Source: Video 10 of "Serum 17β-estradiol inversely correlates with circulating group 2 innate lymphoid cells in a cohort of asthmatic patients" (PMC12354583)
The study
The authors compare control (CTL) and plcg2 knockdown (plcg2kd) human neutrophil-like HL60 cells, following calcium, Ras, PIP3 and actin reporters after adding the chemoattractant fMLP, and cell migration in chemoattractant gradients.

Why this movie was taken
By its number and the supplement's heading, it follows actin with GFP-F-tractin (green) after 10 nM fMLP, added at the beginning of the movie. The supplement's numbering is inconsistent: Video 10 could instead be the PIP3 sensor PH-GFP (green) with a plasma membrane marker (red) at 0.1 nM fMLP. The red marker is not named for the actin movie; it is probably also a membrane marker. Top row: CTL; bottom row: plcg2kd. Columns, left to right: green, red, transmitted light, merge of these. The printed clock runs from 0.000 to 1.167 min over 29 frames, about 2.5 s apart if evenly spaced. Scale bars: 10 µm top, 5 µm bottom, so the rows differ in magnification.

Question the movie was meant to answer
Does the distribution of the green reporter change after fMLP, where and when, and does this differ between the control and the knockdown cell?

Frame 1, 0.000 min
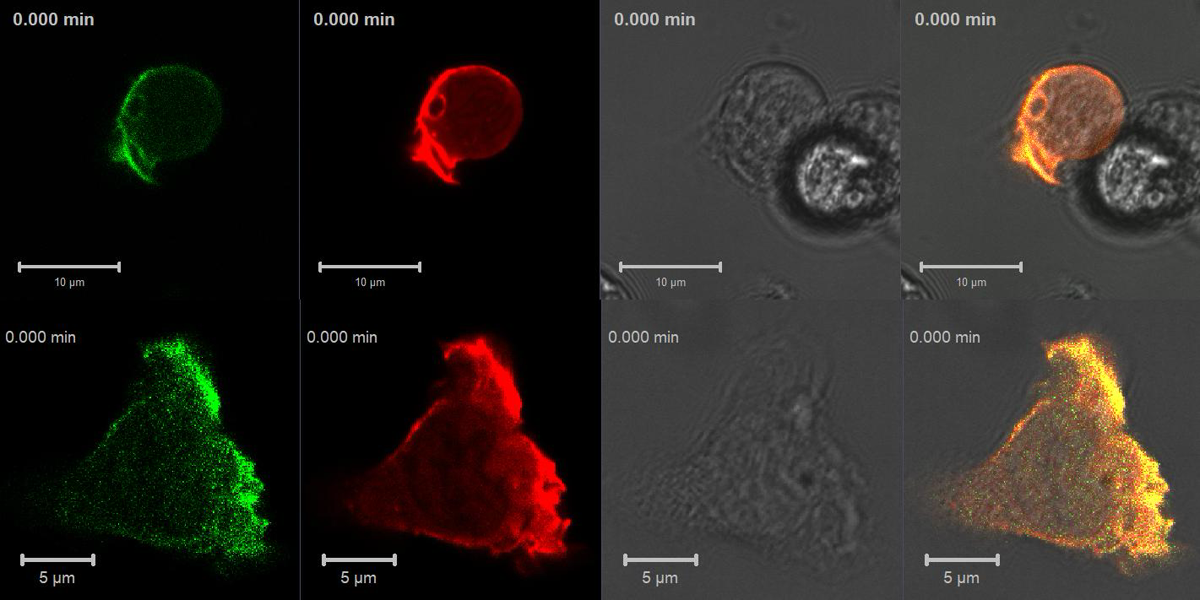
These are two human neutrophil-like HL60 cells, which migrate by assembling branched actin at a front and contracting at a rear. fMLP binds a Gi-coupled receptor whose Gβγ subunits, with active Ras, switch on PI3K, so PIP3 accumulates and, through Rac and Arp2/3, actin polymerizes under the membrane. PLCγ2 hydrolyzes PIP2 into IP3, which releases calcium, and diacylglycerol. Calcium helps recruit CAPRI, a Ras inhibitor, to the HL60 membrane, and Gβγ can also activate PLCβ2/3 [PMC9630474]. Losing PLCγ2 should therefore weaken a brake on Ras without removing all PLC. The reporter is most likely F-tractin, which binds filamentous actin, although the supplement's numbering leaves PH-GFP possible.

Neither cell starts from a uniform resting state. The control cell has a smooth, round body about 10 µm across, with reporter concentrated along one side in folded protrusions and little on the opposite cortex. A small ring just inside that side carries both signals and is probably a macropinosome or a membrane fold. The knockdown cell is spread over roughly 16 µm, with strong reporter in two ruffled lobes along one broad edge and a faint, tapered end opposite, so it can polarize without full PLCγ2. HL60 cells lacking CAPRI are also flatter and very active in protrusion [PMC9630474], so this shape could itself follow from the knockdown. In both cells the reporter-rich regions are rich in the probable membrane marker, so stacked membrane may account for part of the enrichment. These patterns probably predate any response to fMLP.

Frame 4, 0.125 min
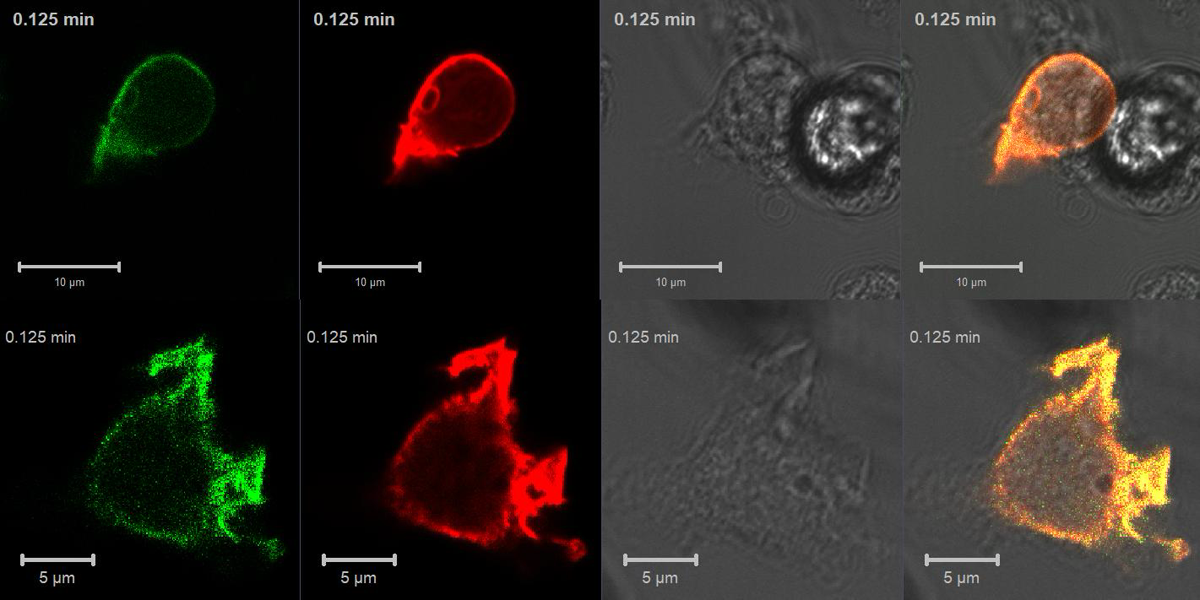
By 0.125 min both cells begin to shift toward a whole-perimeter pattern, as expected if fMLP receptors all around the surface drive actin polymerization under the membrane. The image is disturbed at 0.042 min for the knockdown cell and at 0.083 min for the control, which probably marks each addition, so exposure so far is only a few seconds. The control rim is still incomplete: reporter spreads from the old protrusive side onto the rounded body, but the far cortex barely rises above the interior, while the folded protrusions merge into one tapered projection. The knockdown cell, apparently stimulated a frame earlier, already has a speckled rim around nearly all of its perimeter as its interior dims. Losing PLCγ2 does not visibly block this early step, and its two ruffled lobes stay strongest and sharpen into thin, folded sheets.

The membrane marker sharpens at the same edges, and the knockdown cell's tapered end fades in both signals while its texture persists in transmitted light. A focus shift, perhaps from adding the fMLP, could therefore explain part of the rim.

The control cell's ring remains closed just inside the cortex. Its torn outline at 0.083 min comes with a matching notch in the opposite cortex, so the cell was jolted during the scan; a macropinosome and a fold both remain possible.

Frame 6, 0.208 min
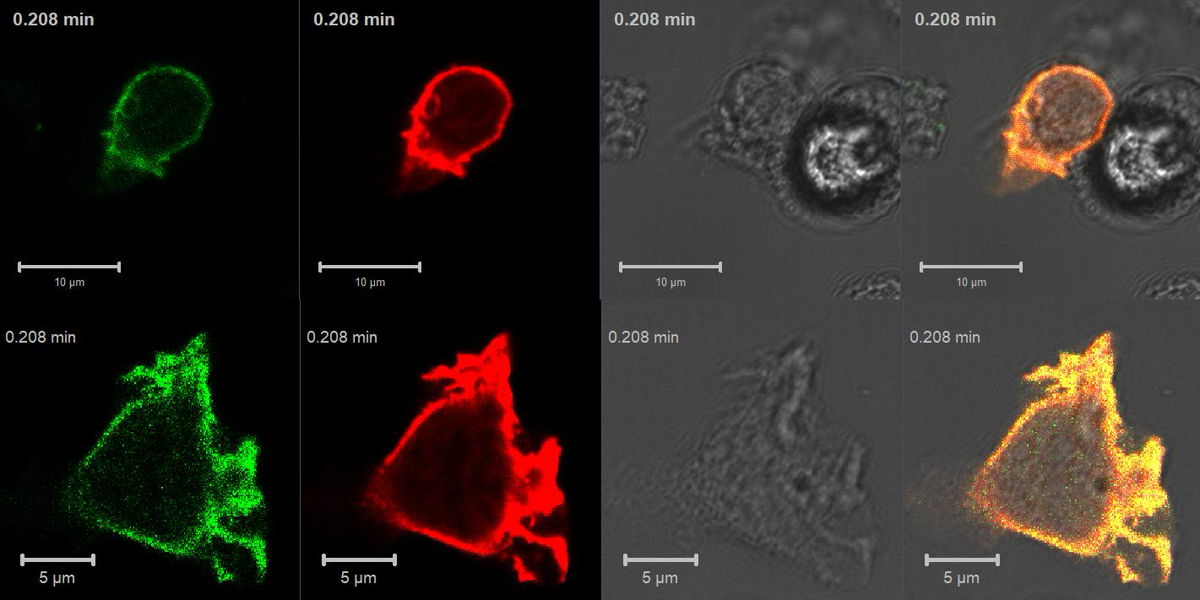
The whole-perimeter phase is established in both cells by 10-13 s on the clock, so receptor signalling has probably driven cortical change over the entire surface within several seconds of fMLP arrival. The control rim closes at 0.167 min and keeps brightening: reporter on the formerly faint side now stands about 2.5 times above its starting level. Its tapered projection shortens in this plane and splits into small points at its base, so its front-like side stands out less.

The knockdown cell's speckled rim becomes smoother and more continuous, mostly in the last 2.5 s, and its rear cortex has also gained more than twofold, so the global step proceeds with reduced PLCγ2. Its ruffles keep remodeling: one arched sheet breaks into short folds and the other lobe sends out branching fingers, and these remain its strongest reporter sites.

In both cells the membrane marker rises along the rim almost as much as the reporter, leaving their ratio there nearly unchanged. The rim could therefore contain more folded or edge-on membrane rather than more actin per membrane area. In the knockdown cell both signals also jump by over a quarter in the last 2.5 s as its outline reappears toward the tapered end, where transmitted light already showed cell texture. A focus shift probably explains much of that jump.

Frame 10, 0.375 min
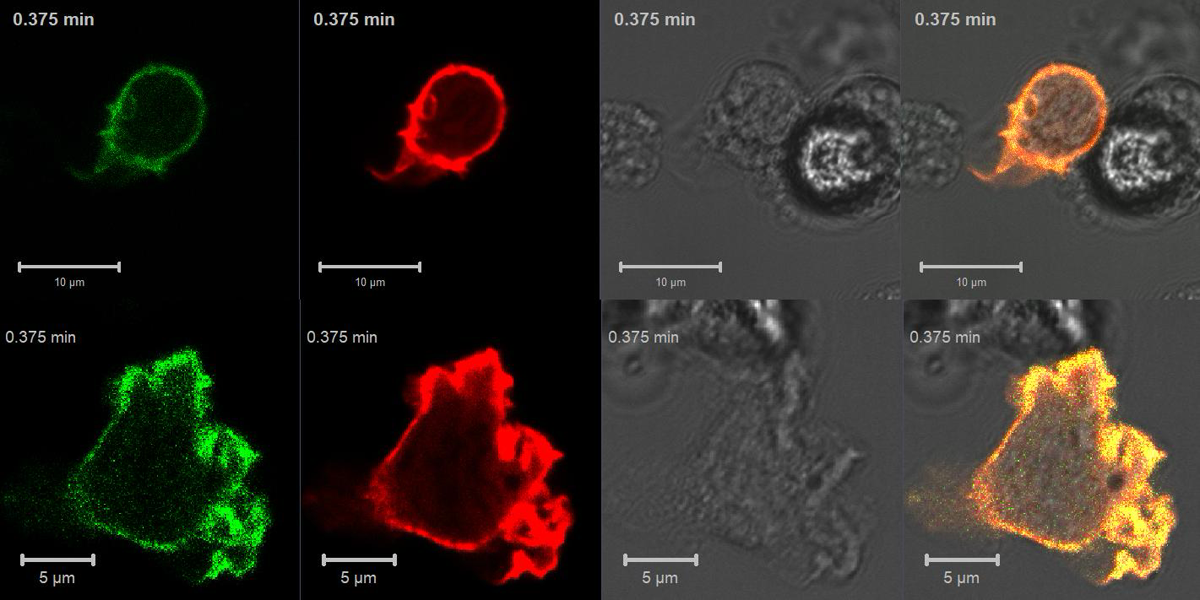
From about 13 to 23 s the two cells diverge in shape while both keep a cortical rim. The control cell stays rounded with a continuous reporter rim, so actin remains spread around its cortex. Short spikes persist on its formerly protrusive side, while the blurred projection resolves into a thin, curved tail carrying both signals. This could be a retraction fibre left as the projection withdraws, or a process coming into focus.

The knockdown cell's rear rim is thinner than the control's, roughly 0.5 against 0.8 µm, but it is also continuous and stands about as far above its interior, near fourfold in both cells. It was brightest near 0.250 min and has since lost over a quarter of its reporter, with a smaller loss of marker, so the global response may be easing there. Meanwhile the two original lobes go on ruffling. Near 0.25-0.29 min their separate folds and fingers fill in to form broader sheets; one lobe then becomes a blunt extension of the body edged with reporter, and the other folds into loops around dark gaps. Active protrusion therefore continues with reduced PLCγ2, probably through Rac and Arp2/3. The membrane marker follows the same folds, so reporter brightness alone does not show more actin per membrane area. The tapered end's brief reappearance in both signals is probably focus.

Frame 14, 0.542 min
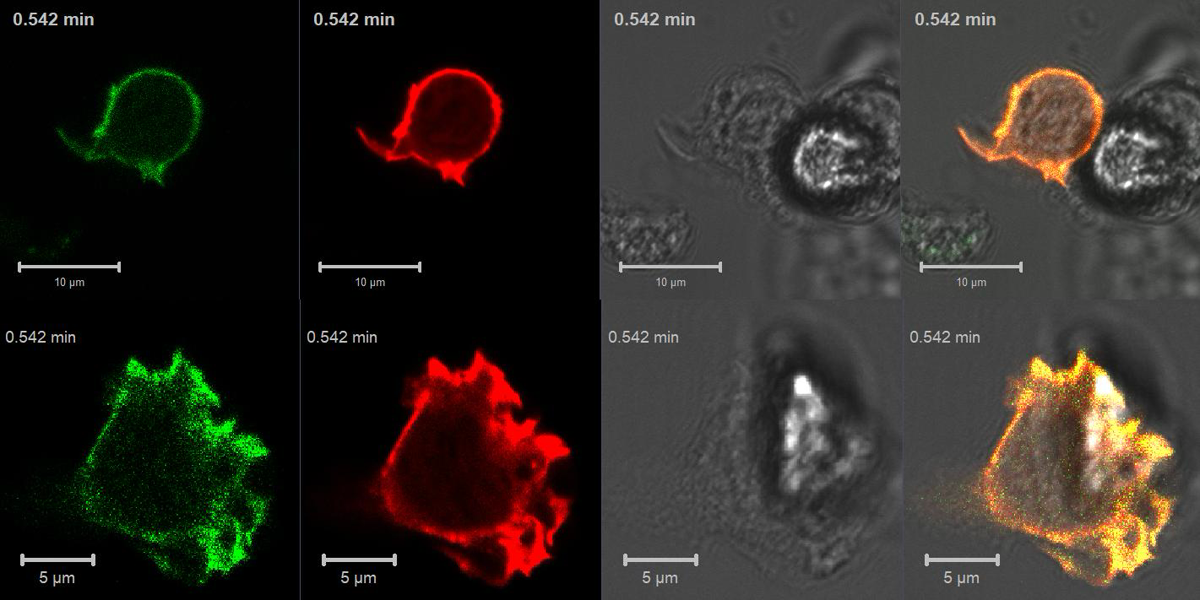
From about 23 to 33 s the control cell keeps its cortical rim, while its remaining protrusion becomes confined to a few sites. Most short spikes on the formerly protrusive side smooth away, and the internal ring fades from the plane. The tail lengthens and swings outward, and a small forked projection develops beside it. The tail's tip moves about 4 µm, which argues against a retraction fibre, since a fibre anchored at its tip would stay put; a free process or a thin sheet seen edge-on fits better.

The knockdown cell continues to ruffle strongly. Its blunt lobe breaks into pointed fingers, the notch between the two lobes partly fills, and the other lobe's loops open and refold, making the ruffled side more nearly one jagged front. Its lower rim weakens as a fold separates beneath it, but the straight flank keeps a sharp rim and the rear as a whole loses only about a tenth of its reporter. Strong one-sided ruffling thus coexists with a largely surviving global rim despite reduced PLCγ2, probably through continuing Rac–Arp2/3 activity, although the membrane marker still matches these folds. The refractile cell crossing in transmitted light carries no visible label and probably lies above.

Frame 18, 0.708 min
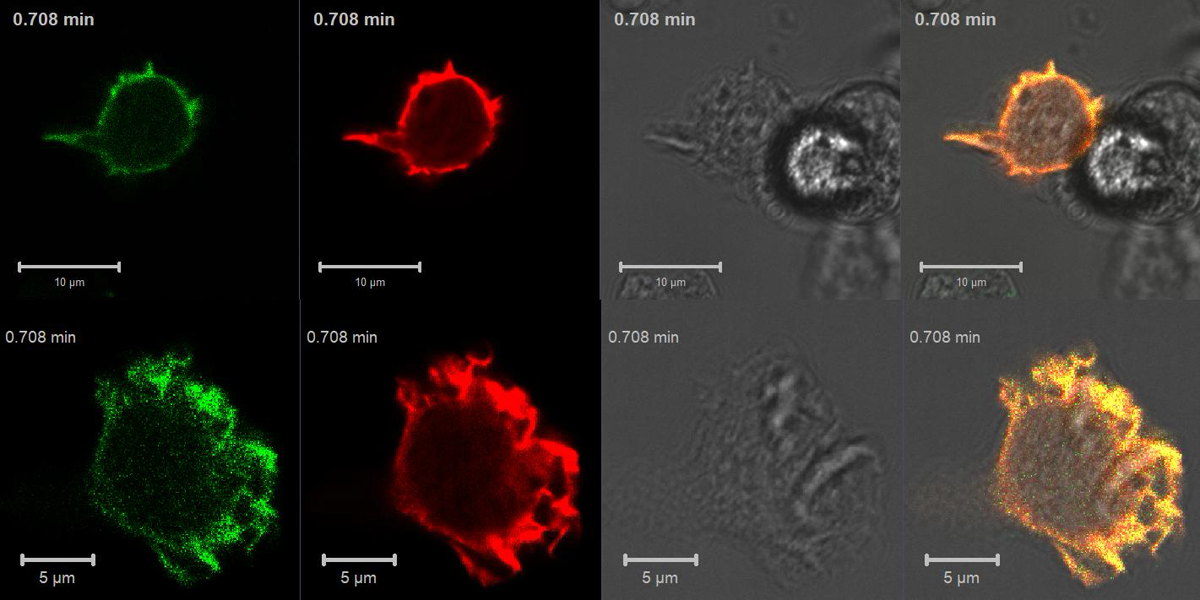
From about 33 to 43 s, the control cell begins protruding from cortex that had been smooth. Small spikes carrying both signals become distinct around 0.625 min on the side away from the tail and the adjoining flank, then lengthen. The rim behind them is brightest at about the same time and then loses about a fifth of both signals by 0.708 min, so local protrusion begins as the global rim starts to wane. The forked projection meanwhile shrinks into the rim, and the tail straightens and broadens at its base, favouring a folded sheet over a fibre. Local actin patches after a global peak are known from other chemotactic cells; these spikes could be such a second phase, but no single front has emerged.

The knockdown cell's rear rim fades over the same interval, losing about a quarter of both signals, so reporter becomes more one-sided. Its ruffled side extends: fine curls spread around the corner onto the formerly straight flank, whose sharp rim blurs. One lobe arches around a gap several micrometres wide at 0.625 min, which folds then divide into smaller pockets, resembling an open macropinocytic cup, though closure is not visible. With the refractile cell gone, transmitted light shows ridges there, confirming real folds. Reduced PLCγ2 thus still permits sustained, broad ruffling, but the different starting shapes limit comparison.

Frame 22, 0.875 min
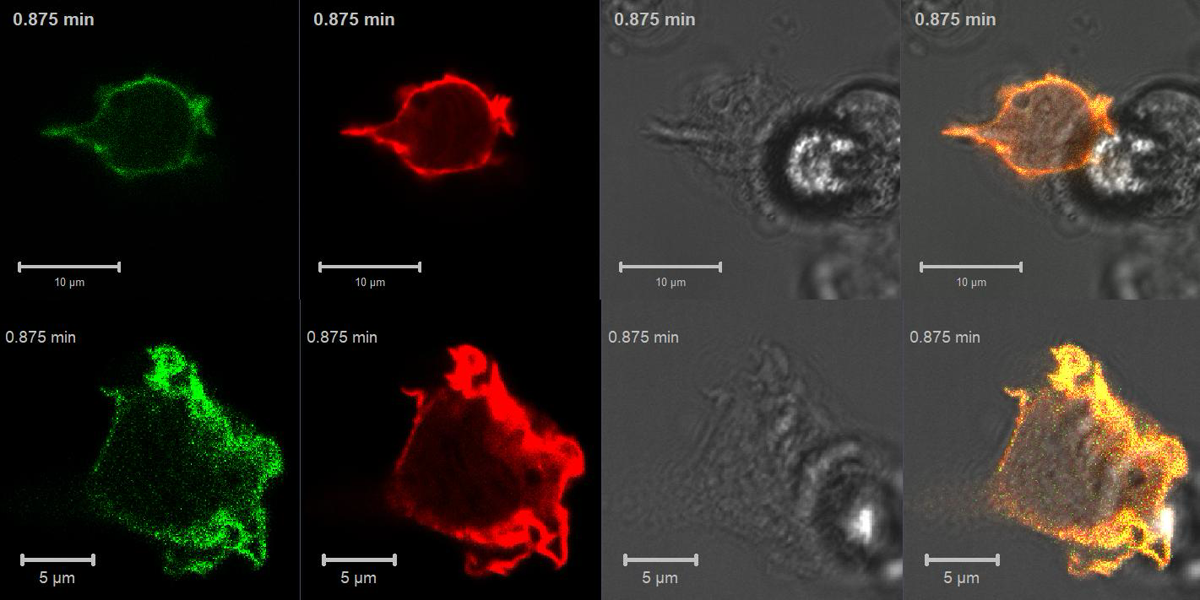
From about 43 to 53 s, both cells concentrate protrusion at fewer sites. The control cell becomes more elongated as its body tapers into the tail. Its rim away from the tail keeps fading to about two thirds of its 0.625 min brightness by 0.750-0.833 min, while the body near the tail blurs, then partly recovers by 0.875 min. The membrane marker does the same, so waning actin and a focus change could both contribute. Its small spikes flatten, and a forked ruffle carrying both signals emerges opposite the tail. At 0.833 min part of it looks detached, so it is probably a sheet crossing the focal plane. This could be an emerging front, but the ruffle adjoins the refractile cell, so contact could also influence its position.

The knockdown cell consolidates its ruffles: one lobe curls into a ring that largely fills in by 0.833 min, and folds beside it merge into a thick band. The corner curls withdraw to a small hook while the adjoining flank straightens, so their spread was transient. A small dark round compartment persists inside the other lobe. Transmitted light probably shows the same compartment as early as 0.083 min, so it is more likely an older vacuole than a macropinosome formed by these ruffles. Reduced PLCγ2 still permits one-sided ruffling, with the membrane marker following the same folds.

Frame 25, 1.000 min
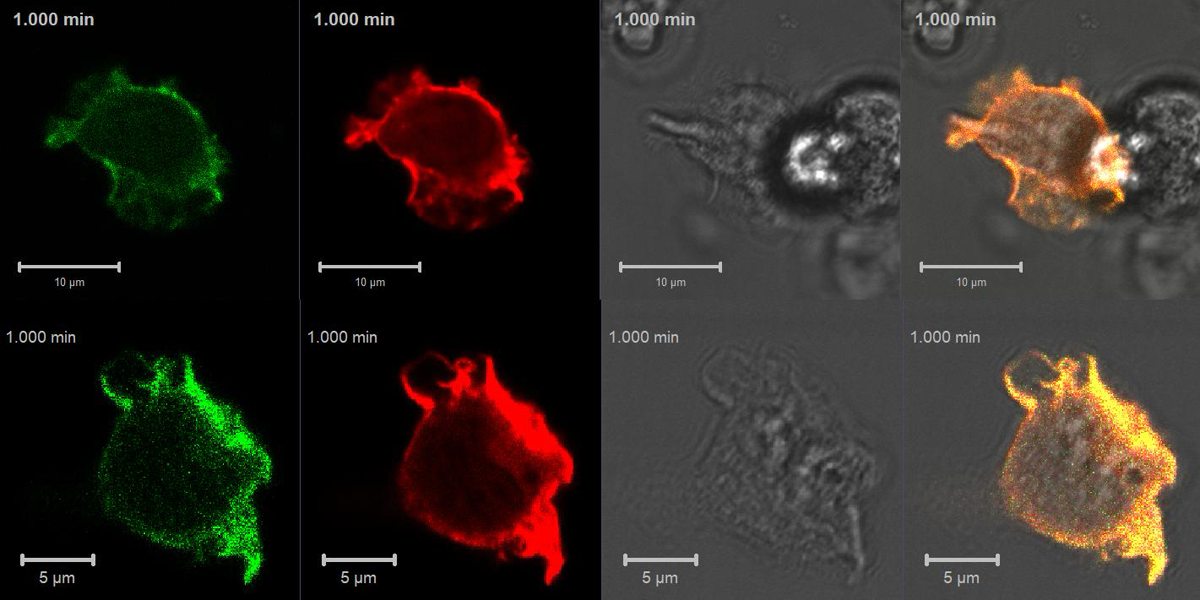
From about 53 to 60 s the control cell changes from a rounded outline to a broad, ruffled one. The ruffle opposite the tail shrinks, so it was not yet a stable front, while a new fork beside the refractile cell curls into a ring about 2 µm across, then becomes a ragged ruffle. On the adjoining flank, a fan now reaches about 5 µm past the rim, with a fainter veil across the body. A dim haze already covers nearly the same area at 0.917 min and brightens largely in place, and total reporter and marker in this plane each rise by about half by 1.000 min. The sheet has therefore mostly settled into focus, probably as the cell flattens onto its substrate, rather than extending 5 µm in 5 s. Reporter and marker form a mesh in the fan, suggesting a thin ruffled lamella, probably built by Rac and Arp2/3. The fan carries roughly 15% more reporter per marker than equally bright parts of the body, a modest hint of extra actin.

The knockdown cell's corner hook lengthens into a thin arch around a space about 3 µm wide. The space looks as dark as outside the cell, favouring an open cup over a bleb. The opposite lobe's loops collapse into one point, and the tapered side rounds out. Reduced PLCγ2 still permits new protrusion.

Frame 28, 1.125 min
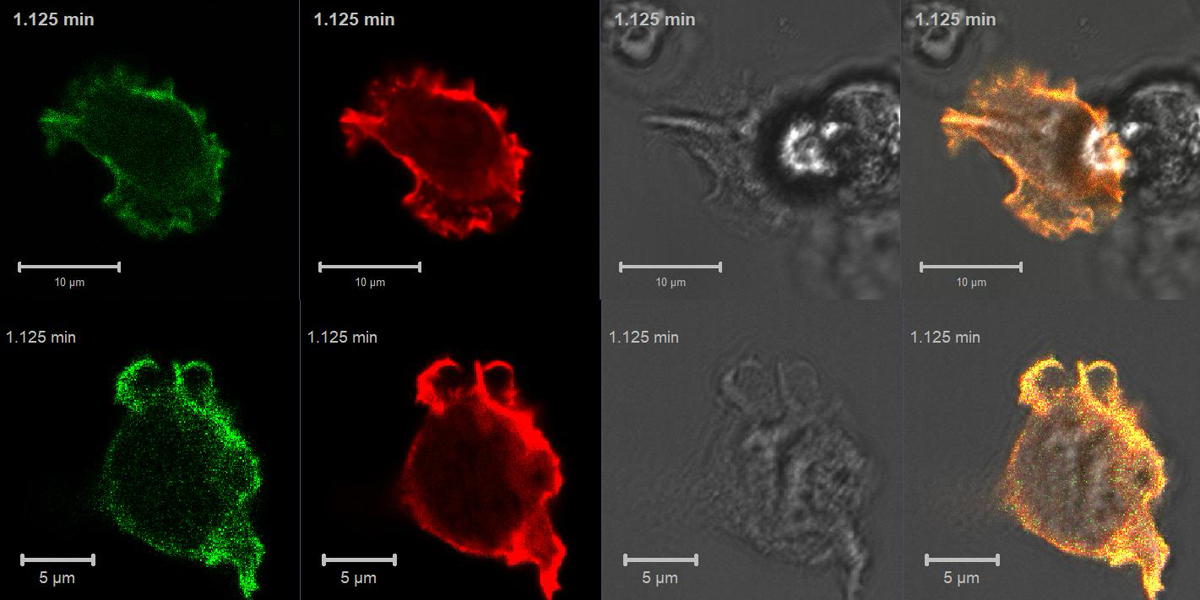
From about 60 to 68 s the control cell turns its rounded cortex into a spread, ruffling margin. The fan's edge advances steadily but slowly, about 0.7 µm in 7.5 s, while reporter and membrane marker gather at its scalloped edge and the old cortical line between fan and body fades. This supports a real lamella pushed by actin, although its first appearance was exaggerated by focus. The veiled flank likewise resolves into a toothed sheet, and the end of the tail flares into a small forked ruffle. Actin assembly has probably moved from the cortex to these sheet edges through Rac and Arp2/3, but on several sides at once, so there is still no single front.

The knockdown cell concentrates new protrusion at its corner. The arch's outer wall thickens while its tip stays unsealed, and from 1.083 min a second arch about 2 µm wide curls from the neighbouring spike. The arches carry roughly a quarter more reporter per marker than equally bright parts of the body, so folded membrane alone does not explain them and local actin enrichment is likely. Paired open cups fit macropinocytic ruffling, though neither closes. The thick reporter band along the ruffled side thins in both signals, so folded membrane is probably unstacking or leaving the plane. The opposite lobe narrows. Reduced PLCγ2 still permits new cup-like ruffles over a minute after fMLP.

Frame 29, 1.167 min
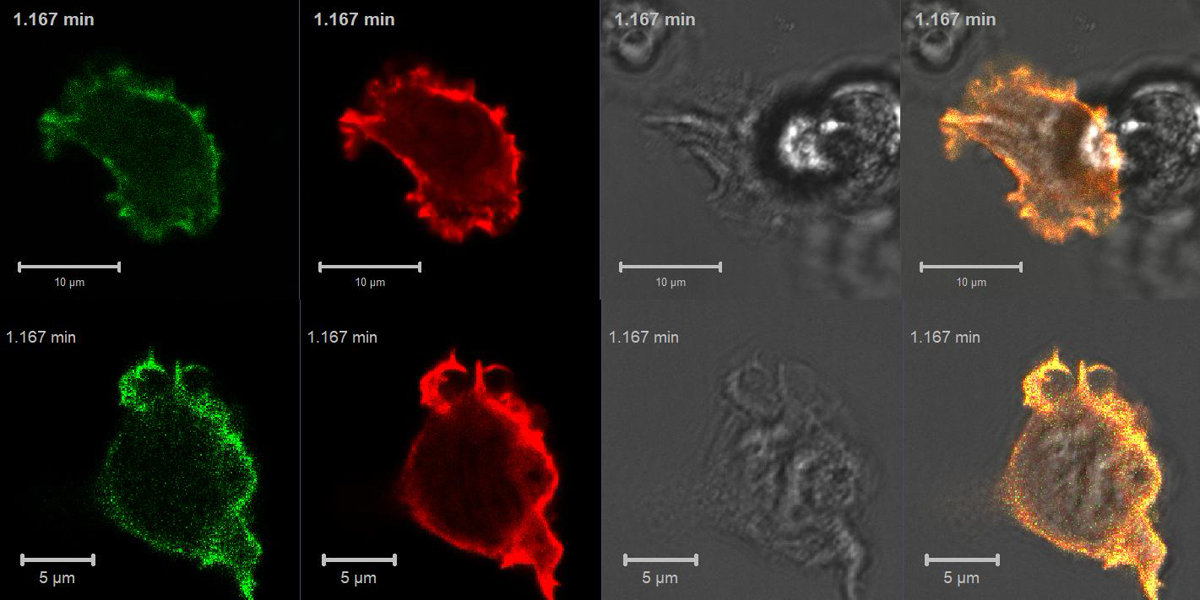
In the last 2.5 s, both cells keep remodeling their ruffles without starting a new phase. The control cell's lamella creeps forward about 0.2 µm. Its mesh gathers into separate points carrying both signals, and the toothed margin beside the refractile cell smooths, so its edges are still unstable and no single front has formed.

The knockdown cell's first arch sends out a spike about 1 µm long, either rapid actin-driven growth or a fold turning edge-on. The second arch loses its outer wall in both signals, so it is reopening or leaving the plane; neither cup has been seen to seal.

Overall, the control cell goes from one-sided protrusions to a continuous rim, then to ruffles on several sides. The knockdown cell gains a comparable though thinner rim, which gradually fades along its rear, but keeps its original ruffled side. Reduced PLCγ2 therefore did not abolish either response here. The early rim rises almost equally in the membrane marker, so it is weak evidence for actin; the late sheets and arches carry modestly more reporter per marker and are better evidence. With one cell each and different starting shapes, the movie cannot show whether PLCγ2 changes the strength of either response.

